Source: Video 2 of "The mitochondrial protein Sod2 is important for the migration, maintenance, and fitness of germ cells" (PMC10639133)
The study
The authors study the role of Sod2, which detoxifies reactive oxygen species (ROS), in early zebrafish embryos, especially in primordial germ cells (PGCs), which migrate as single cells and form bleb-type protrusions.

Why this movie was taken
To look at PGCs under raised oxidative stress. Both embryos are wild-type. Left panel: DMSO (control). Right panel: 400 µM neomycin, a drug reported to increase oxidative stress, given from 3 hours post fertilization until the end of the experiment. Each panel shows one PGC in a live embryo, with the cell front up and the back down. The grey signal is probably a membrane-targeted EGFP expressed in germ cells, but the legend does not name it. Yellow asterisks are marks added by the authors. Spinning disk confocal, 63x objective, one frame every 5 s; the printed clock runs from 0 to 145 s. No scale bar; the exact embryo age is not stated.

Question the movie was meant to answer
Does neomycin treatment change protrusion formation and polarity in PGCs, and if so, how?

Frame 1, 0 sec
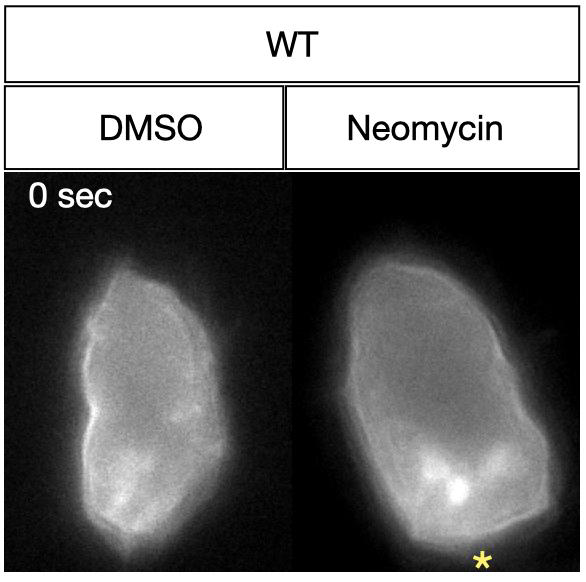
Each panel follows one primordial germ cell, which in zebrafish migrates alone through the embryo toward the future gonad, guided by the chemokine Cxcl12a acting through Cxcr4b. In other work on these cells, actomyosin contraction pressurizes the cytoplasm, and where the membrane loosens from the cortex, cytoplasm pushes it out as a bleb within seconds. Cortical actin then rebuilds beneath it. Polarity confines blebs to the front, while membrane–cortex linkers such as ezrin hold the back. The experiment asks whether neomycin disturbs where these protrusions form. It is used here to raise ROS, but it also binds the phosphoinositide PIP2, which supports membrane–cortex attachment, so a change need not come from ROS alone.

At the start, both cells are elongated along the front–back axis. The probable membrane EGFP outlines the surface and brightens internal patches toward the back, probably clustered endomembranes. The control cell has a tapered front and a slight indentation along one flank, which could be local contraction or pressure from neighbours. The neomycin cell has a broad, smooth front, so the drug has not abolished its elongated shape. The authors' asterisk marks its back, but the membrane there is only gently curved; one frame cannot show whether it is protruding.

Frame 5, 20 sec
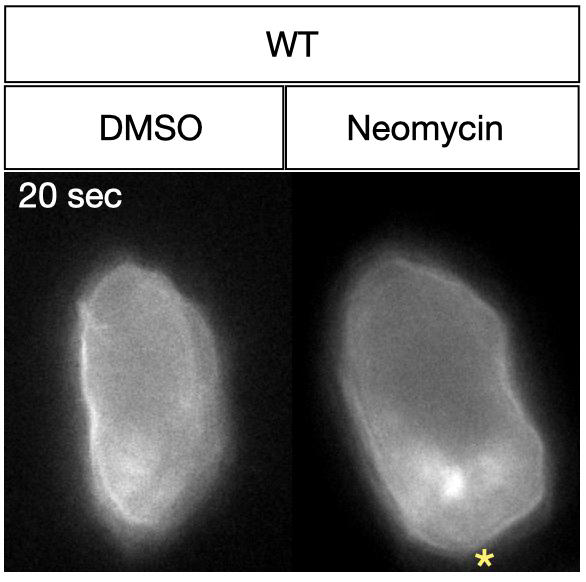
The control cell is already migrating, while the neomycin cell pushes slightly outward at its back. The control cell draws its back inward and narrows it, and its tapered tip advances and broadens into a rounded front. Back and front each move forward by about 4–5% of the cell's length in 20 s, so the whole cell shifts without a distinct bleb. The flank indentation also flattens, so it was transient. This fits rear contraction with cytoplasm moving forward.

In the neomycin cell, the back membrane beside the asterisk changes from angular to a rounded bulge over these 20 s, but it moves out by only about 1% of the cell's length. The bright internal patches do not move backward with it, so this is local outward movement rather than drift of the whole cell. Cytoplasmic pressure is probably pushing out a rear that is held less firmly, through weaker membrane–cortex attachment or a softer cortex. The bulge is so shallow and gradual that relaxation of the rear corners remains possible. A shoulder also swells on one flank near the front, above a new indentation, so shape change is not confined to one end.

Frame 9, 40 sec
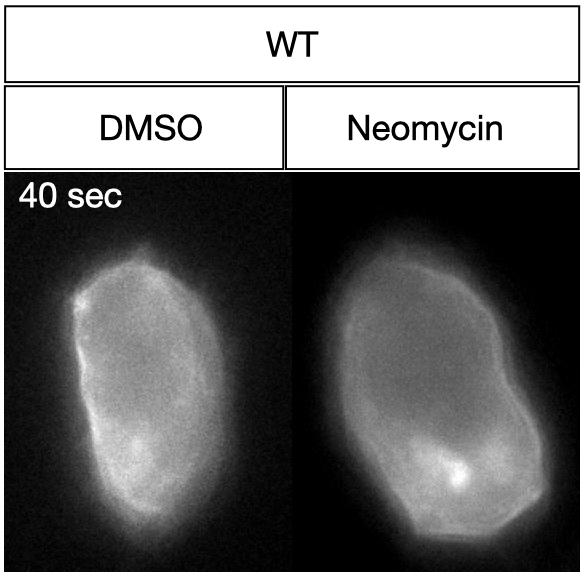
The neomycin cell now takes its back in. From about 25 s the bulging back membrane flattens and regains angular corners, and by 40 s it has moved forward by about 4–5% of the cell's length, several times the bulge's own height; the authors drop their asterisk at 40 s. The bright internal patches move forward with it, so this is retraction of the whole rear as well as loss of the bulge. A small bleb whose membrane regains an actin cortex and is pulled in by myosin would fit, though neither protein is labelled. If so, the drug has let a protrusion form at the wrong end without preventing the rear from contracting. The front shoulder smooths into a broad curve without a clear advance.

The control cell keeps migrating: its back draws in and its leading edge moves forward by a similar amount, about 3–5% of the cell's length, while the front broadens. Membrane signal strengthens at one front corner, near a fine inward-pointing line. This may be folded membrane: in other work, PGCs carry surface invaginations at the front that supply growing blebs (PMC8260996), but no distinct bleb has formed there yet.

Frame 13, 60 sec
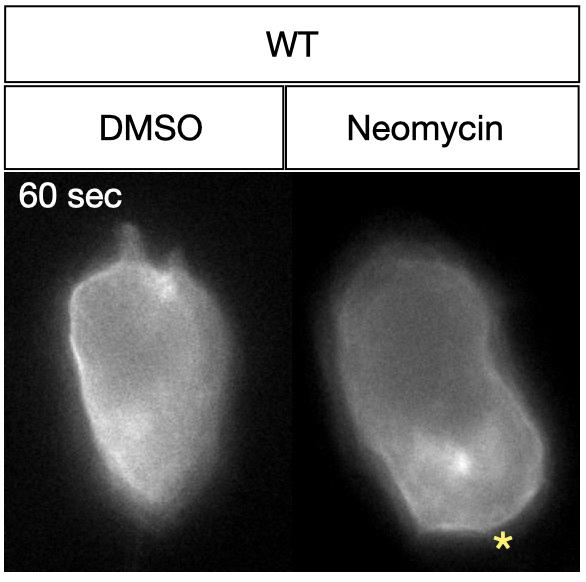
The control cell keeps its outward activity at the front. From about 40–45 s a finger-like protrusion lengthens from its leading edge, with a shorter one beside a newly brightened membrane patch. Their position fits the actin-rich filopodia that PGCs extend at the front to sense Cxcl12a, which in other work reach about 3 µm and last about 28 s (PMC4397908). The longer one is blunt, though, and looks too thick for a single sharp filopodium, so a narrow cytoplasm-filled protrusion, or a filopodium blurred by lying out of focus, is also possible. By 55 s the bright front corner has rounded outward and its bright spot has gone. This is consistent with folded membrane being spent on a small bleb-like expansion, though the fold could also have left focus. Meanwhile the back keeps drawing in and tapers to a point, as expected if it is contracting.

The neomycin cell protrudes at its back again, after drawing it in further. The angular rear corner first retracts until about 55 s, then rounds outward by roughly 2% of the cell's length, and the asterisk returns beside it at 60 s. A second episode suggests recurrent weakness there, although the bulge is modest. The flanks pinch into a waist by about 50–55 s, just before the corner moves out, so local contraction may help drive cytoplasm rearward. The leading edge does not advance.

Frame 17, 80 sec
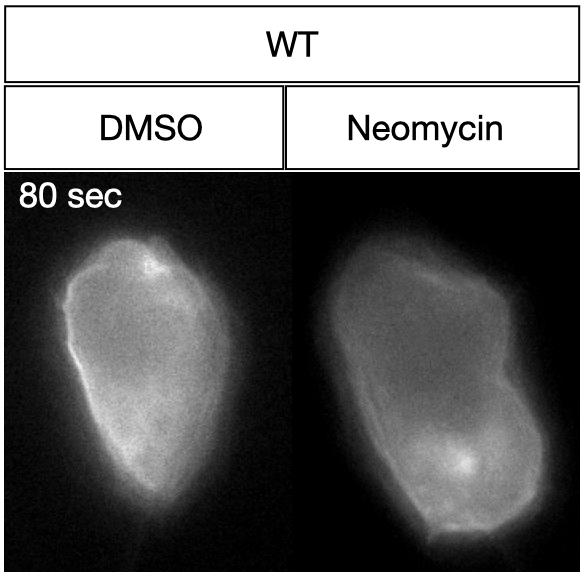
The control cell launches a front bleb. Its leading edge creeps little until 75 s, then a smooth dome swells out within 5 s at the base of the long finger, which is no longer distinct. The membrane between the protrusions moves out by about 3% of the cell's length in that one step. That speed fits pressure pushing out membrane freed from the cortex better than gradual actin growth. A faint line along the old front contour persists beneath the dome, perhaps membrane at another depth. The finger may have been absorbed, contributing membrane to the bleb, or retracted; in other work about 30% of front filopodia are engulfed by forming blebs (PMC4397908). The bright patch beside the dome remains, so any folded membrane there is not fully spent.

The neomycin cell keeps its second rear bulge: the rounded corner stays out to 80 s with little retraction, while the opposite side of the back draws in. A short point at that opposite corner may be a retraction fibre. Meanwhile its front shoulder pushes sideways, mostly between 60 and 75 s, by about 5% of the cell's length, turning the waist into a notch. This is larger than either rear bulge so far, and its timing could suit a flank bleb. A blurred second contour lies outside the bright front membrane, so a shallow front protrusion above or below the focal plane cannot be excluded, but no distinct forward bleb is in focus.

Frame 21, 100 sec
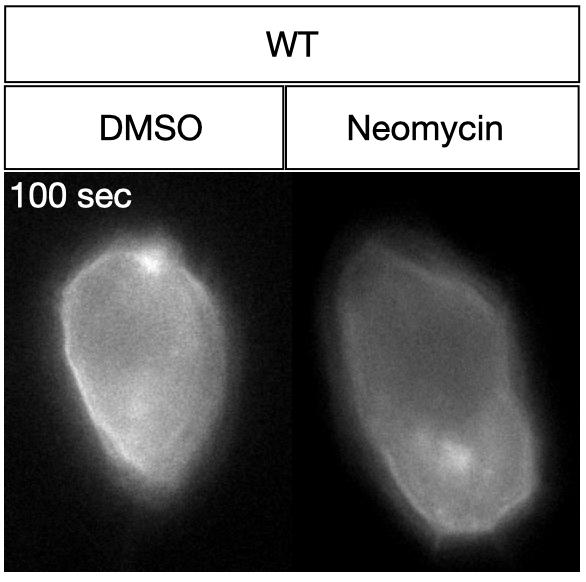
The control cell now consolidates its front bleb. The faint line beneath the dome fades by about 85–90 s, and the dome settles slightly into a broader, continuous front. This fits a cortex rebuilding under the new membrane and pulling on it gently, though actin is not labelled. The bright patch beside it becomes stronger and more compact, so membrane may be gathering or folding there again as the bleb settles; movement into focus could also brighten it. The shorter protrusion beside the patch persists as a small, blurred bump until it merges with the front. The tapered back draws in by another 3% or so of the cell's length, and a faint thread trails behind it, probably a retraction fibre.

The neomycin cell enters a quieter phase at its back, with no new bulge. The rounded rear corner holds until about 85 s, then draws in slightly and turns angular, completing the second rise and fall. Fine threads trail from the rear corners, probably retraction fibres still attached to the surroundings; since the control cell has one too, they are not a sign of the drug. The front shoulder withdraws, especially from 95 s, and the notch becomes shallow. Its lateral protrusion was therefore reversible too, and the front narrows without advancing.

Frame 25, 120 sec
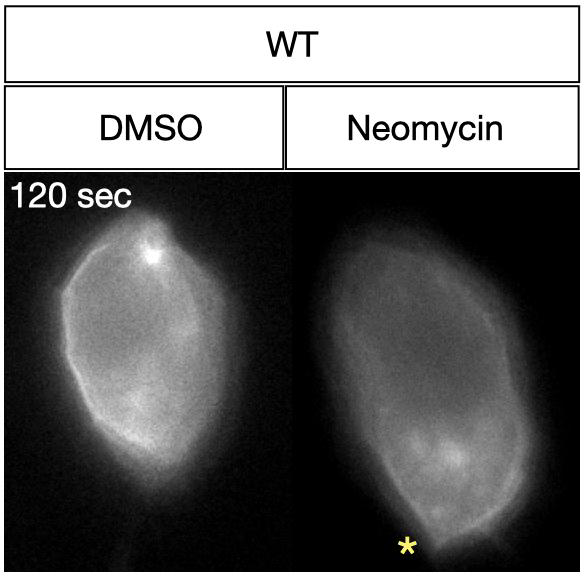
The control cell protrudes again at the same front site while drawing in its back. Its front gathers into a blunt point over the bright patch by 110–115 s, then a rounded cap swells beyond it by 120 s, with the older front contour still visible as a line beneath. As with the first bleb, this fits pressure lifting membrane off the cortex. The patch stays bright, so if it is folded membrane, the reserve is not obviously spent. The tapered back shortens and blunts, consistent with rear contraction pushing cytoplasm forward.

The neomycin cell reshapes its back asymmetrically, ending its quiet phase. One rear corner extends into a point from about 105 s, and the asterisk returns beside it at 115 s, while the opposite corner rounds and draws in and the flank notch smooths out. Cytoplasm may be entering a weakly held corner, but because a thread already trailed there, a still-attached corner being stretched as the rest contracts is equally plausible. The front rounds without a distinct bleb.

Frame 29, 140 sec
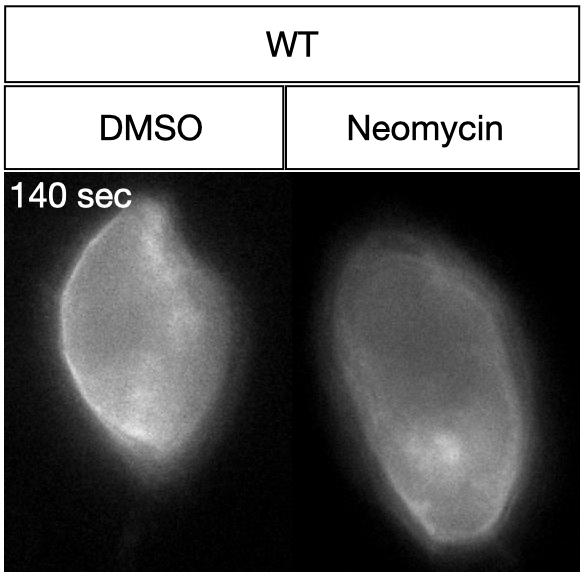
The control cell extends its front protrusion while the reserve beside it seems to be used up. The cap lengthens steadily into a blunt lobe, and the bright patch fades and spreads into a streak running back from the tip. After staying bright through the first bleb, the patch now behaves like folded membrane being drawn into the growing surface, though a focus shift could add to the fading. One flank hollows behind the lobe, and the other smooths into a curve. The back stays tapered without protruding.

The neomycin cell pushes out its back again. By 125 s the slanted membrane beside the pointed corner has moved outward, making a blunt lobe marked by two asterisks, while the adjacent flank draws in. This favours cytoplasm filling a weakly held rear over mere stretching of an attached corner, perhaps squeezed there by flank contraction. The lobe then rounds without growing much, and both asterisks are gone by 140 s, although the bulge has not clearly retracted. The front still forms no distinct bleb.

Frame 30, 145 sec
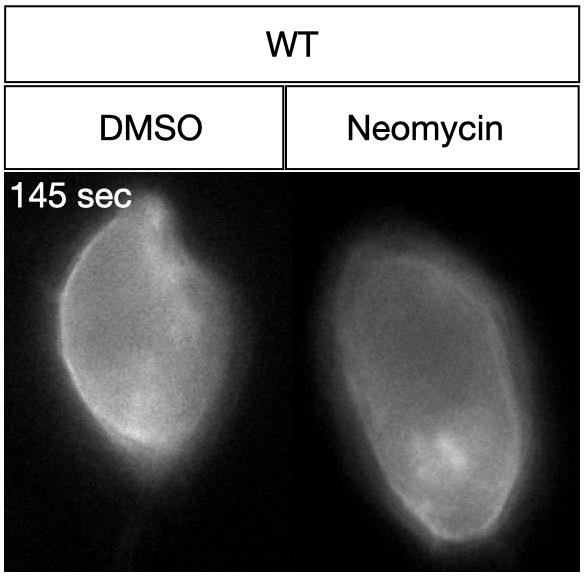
The control cell keeps its front lobe extended while its back barely moves. The lobe lengthens very slightly and narrows as the flank behind it hollows further, consistent with contraction at its base and cytoplasm moving into the tip. The membrane streak fades again, leaving a small bright spot near the tip, which fits folded membrane continuing to enter the surface, though focus could contribute.

The neomycin cell begins to take back its latest rear bulge: the rounded side flattens and the back tapers, while the front flattens slightly without blebbing. Only 5 s are visible, so full retraction is not shown.

Across the movie, the control cell confines clear protrusions to its front and shifts forward by about a quarter of its length, whereas the neomycin cell repeatedly forms modest, reversible ones at its back and flank and shifts by only about 6%. Neomycin therefore seems to disturb where protrusions form rather than the ability to make them, perhaps through weaker rear membrane–cortex attachment. One cell per condition cannot establish this, or separate ROS from PIP2 binding.

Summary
Zebrafish PGCs probably advance by squeezing cytoplasm forward with actomyosin contraction; blebs form where membrane leaves the cortex, then a new cortex stabilizes them. The control cell fits this cycle. Its back draws in until about 125–130 s and its front moves forward from the start, even before a distinct bleb appears. Finger-like protrusions stand at its front by 60 s, and a smooth bleb swells there between 75 and 80 s and settles by 100 s. A second cap emerges by 120 s and lengthens into a lobe by 145 s. The cell shifts forward by about a quarter of its length.

The neomycin cell spends its activity elsewhere. Its back bulges by about 1% of its length by 20 s, then the whole rear draws in until about 50 s. A rear corner rounds out from 55 to 65 s and holds until about 85 s, and a pointed corner and blunt lobe form from 105 to about 130 s. A front shoulder pushes sideways by about 5% around 60–75 s and withdraws by 100 s. Its front forms no distinct bleb in focus, and the cell shifts by only about 6% of its length, mostly before 75 s. Weak rear membrane–cortex attachment could explain this; actin, myosin and linkers are unlabelled.

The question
The movie answers partly. In this pair, neomycin does not stop protrusion but changes its place and form. The control cell protrudes clearly only at its front (80 and 120–145 s). The neomycin cell shows small, reversible rear bulges (20, 60 and 125–135 s) and a larger flank shoulder (60–80 s), suggesting weakened protrusion polarity while elongation persists. The rear events are subtle: the 115–120 s point could be a stretched attachment, and the authors' asterisks guided attention there. In the paper's companion movie, a germ cell lacking Sod2 also protrudes at its flank and is marked at its back, while one given sod2 mRNA carries no such marks, which fits a shared ROS cause. Still, one cell per condition, one focal plane and no ROS readout cannot establish frequency, or separate oxidative stress from PIP2 binding or general toxicity.

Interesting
1. The control cell's bright front patch persists through the first bleb, then fades into a streak as the lobe grows (120–145 s). It may be folded membrane supplying new surface. Confidence is moderate, since focus could contribute. Fast z-stacks and photoconverted membrane could trace it.

2. The neomycin cell keeps its bright internal patches, probably endomembranes, toward the back while protruding there; in other work the PGC rear holds the Golgi and microtubule-organizing center (PMC8260996). Internal polarity may survive when protrusion polarity fails. The position is clear; the interpretation is tentative. Organelle markers imaged with actin and ezrin reporters, with and without antioxidants, could test it.

3. The neomycin cell's waist deepens by 50–55 s, just before its rear corner pushes out (55–65 s), and a flank draws in as the rear lobe forms (by 125 s). Misplaced contraction may push cytoplasm rearward. Confidence is low, because neighbours could squeeze the cell. A myosin reporter with labelled neighbours would distinguish these, and local laser ablation of the cortex could test whether contraction drives the bulge.

